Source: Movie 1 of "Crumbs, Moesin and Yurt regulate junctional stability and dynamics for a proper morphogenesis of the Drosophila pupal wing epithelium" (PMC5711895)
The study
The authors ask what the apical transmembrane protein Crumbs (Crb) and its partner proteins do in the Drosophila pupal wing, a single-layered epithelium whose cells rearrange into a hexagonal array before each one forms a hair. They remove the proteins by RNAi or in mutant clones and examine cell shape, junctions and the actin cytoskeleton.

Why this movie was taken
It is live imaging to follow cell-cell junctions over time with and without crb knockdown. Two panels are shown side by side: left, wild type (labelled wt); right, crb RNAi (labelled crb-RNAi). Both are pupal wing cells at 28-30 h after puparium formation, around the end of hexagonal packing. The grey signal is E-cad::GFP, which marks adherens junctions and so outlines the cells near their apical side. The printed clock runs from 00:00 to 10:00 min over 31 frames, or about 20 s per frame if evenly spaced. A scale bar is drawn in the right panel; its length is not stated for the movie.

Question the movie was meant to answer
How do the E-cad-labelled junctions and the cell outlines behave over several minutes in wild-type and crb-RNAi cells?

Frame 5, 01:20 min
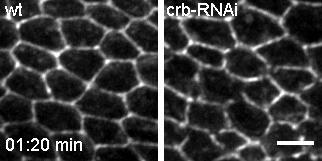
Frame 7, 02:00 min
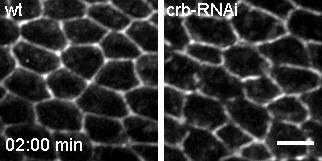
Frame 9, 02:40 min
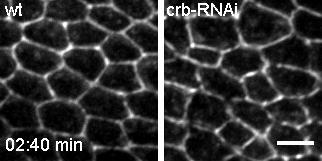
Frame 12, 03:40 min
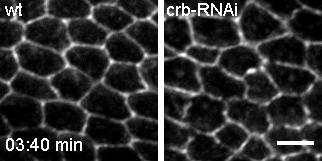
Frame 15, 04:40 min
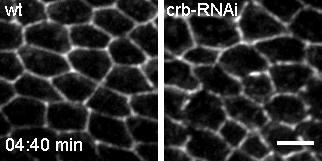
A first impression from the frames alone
E-cadherin forms a crumpled knot opposite a detached border end, and the knot straightens as the border reconnects. Seen: while the border to the right ends freely (about 02:00-04:00), E-cadherin on the facing side is a zigzag cluster of spots, clearest at 02:40-03:40. By about 04:20-04:40 the border has rejoined and the same stretch is a smoother, straighter line. The notes describe the gap but not this knot. Inference: when the border loses its connection, tension on the vertex may drop, so excess junction or recoiled E-cadherin buckles, and it is pulled taut when the link returns. That would make the gap a real mechanical break in the belt rather than only a dim stretch. A vertex that folds or tilts and then flattens could look the same.

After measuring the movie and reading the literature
Apparent E-cadherin knot is two close vertices
In one place in a fly wing lacking Crumbs, a crumpled-looking E-cadherin knot opposite a broken-looking cell border is a short, temporarily bright link between two neighbouring cell corners, and its contour is no more folded while the gap is open than before or after.

The decisive tests, a membrane marker, z-stack or laser cut, do not exist for this event. The test that could be run came out against the claim: 0 of 4 contours facing gaps crumpled at opening and straightened at closure.

In one crb-RNAi border, E-cadherin near its left vertex falls to about 0.2 of typical junction level in frames 7-13 and recovers to about 1 by frame 17. A bright zigzag pair of spots faces the free end, best in frames 9-12. Those parts of the observation hold.

The zigzag has a plain anatomy. Two three-way vertices, where the border attaches and where the bright bar ends, are joined by an edge of 6-11 pixels. The same Z is visible with the border attached, in frames 1-3 and 15-19. Traced between outer vertices, path over chord is 1.053 open and 1.056 otherwise. Local tracing is slightly raised in frames 7-8, yet not in frames 9-13, and is highest after reconnection; a version forced through marked vertices leans weakly toward the claim, within its jitter. Folds below about 2 pixels would escape the measure.

The linking edge did brighten, from 0.64-0.88 to 1.59, and subsided by frames 18-20. But it fails a circular-shift null, and a twofold swing is within what bright spots do in wild type (n=27, 90th percentile 2.12).

Two further gaps gave three facing contours. One flattened as the gap opened and re-bent as it closed, one flattened early but re-bent while still open, one showed no clear relation. This is the opposite of crumpling. It leaves room for a released pull, as does the retreat of the vertex in frames 7-10, but that retreat has no whole-sequence relation to the gap, and vertex movement would itself lengthen and thin the border. Cause is untested, and local tilt in z is not excluded.

The border lengthened from 36 to as much as 44 pixels while open and shortened to 29 after closing (hand-marked, one event). That matches the paper's statement that gaps form as junctions expand and vanish as they retract; it also calls crb-RNAi junctions wiggly and suggests altered tension. Figure 4 shows kinked junctions and a gap kymograph; Figure S3 shows perimeter fluctuation. No figure viewed marks a knot.

Movie 2 is said to lack gaps, so it cannot test the event. Outside the source, the nearest opened paper reports ruffled and stretched amnioserosa junctions.

Conclusion: a real gap beside a bright vertex pair; crumple-and-straighten not confirmed, slack-buckling not supported.

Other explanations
1. Tension-loss buckling, as the first reader states: about 5%. For: higher local path in frames 7-8 and the waypoint version. Against: 0 of 4 contours crumple and recover; two flatten as the gap opens; the gap begins in frames 4-6 while V1 is still moving outward.
2. Mechanical unloading without buckling: about 25%, may coexist with the best explanation. For: flattening at gap 2 lower side and early gap 3 (2 of 4 contours), V1 retreat in frames 7-10 and return in 13-15, and the source kymograph and insets, where the upper vertex moves away and its kink flattens in the open frame. Against: gap 2 upper side shows no clear relation, gap 3 re-bends while open, V1 protrusion has no whole-sequence relation, and V1 was as little protruding in frames 1-2 with the border attached. Vertex movement from cell pulsation would lengthen the border and thin it anyway; direction of cause is not shown.
3. Vertex tilt or height change: about 20% as a contributor. Single channel, no z data. Panel-wide sharpness and spot counts show no jump, which does not test local tilt.
4. Pure noise or display artefact: under 5%; the signal persists for several frames after bleaching is normalised.

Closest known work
PMC5711895 (source, opened): nearest. Same tissue, knockdown, wiggly junctions, gaps tied to length, tension suggested. Left over: only the shape of the contour facing a gap, and that did not crumple. PMC6291457 (passages opened): amnioserosa junctions ruffle with excess length and stretch straight; gaps when myosin activity is reduced; different tissue, no facing vertex. PMC4718732 (passages opened): crb FERM-binding mutant fragments E-cad, with large intracellular clusters in amnioserosa; no vertex knot. PMC3817131 (passages opened): E-cad redistribution on elongating contacts, normally continuous. PMC5703647 (not opened, abstract opening only): junction length fluctuations regulated by actomyosin.

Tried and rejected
Crumpling by local path, marked-vertex path and outer-vertex path: no convincing rise and fall. Kink angle and V1-V2 distance v gap: no relation. V1 protrusion: only in a post hoc window. Knot brightness: fails shift null and falls within wild-type swings. Facing-spot brightening at gap 2: top end brightens (1.05-1.12 to 1.3-2.1, then about 0.9) but bottom dims; top also fails shift null (0.16). Repeat of crumpling at 3 other contours: 0 of 3. Five literature searches gave no match to a facing-vertex knot. Not run: independent marking of vertices, wild-type contour null, measurement of Movie 2.

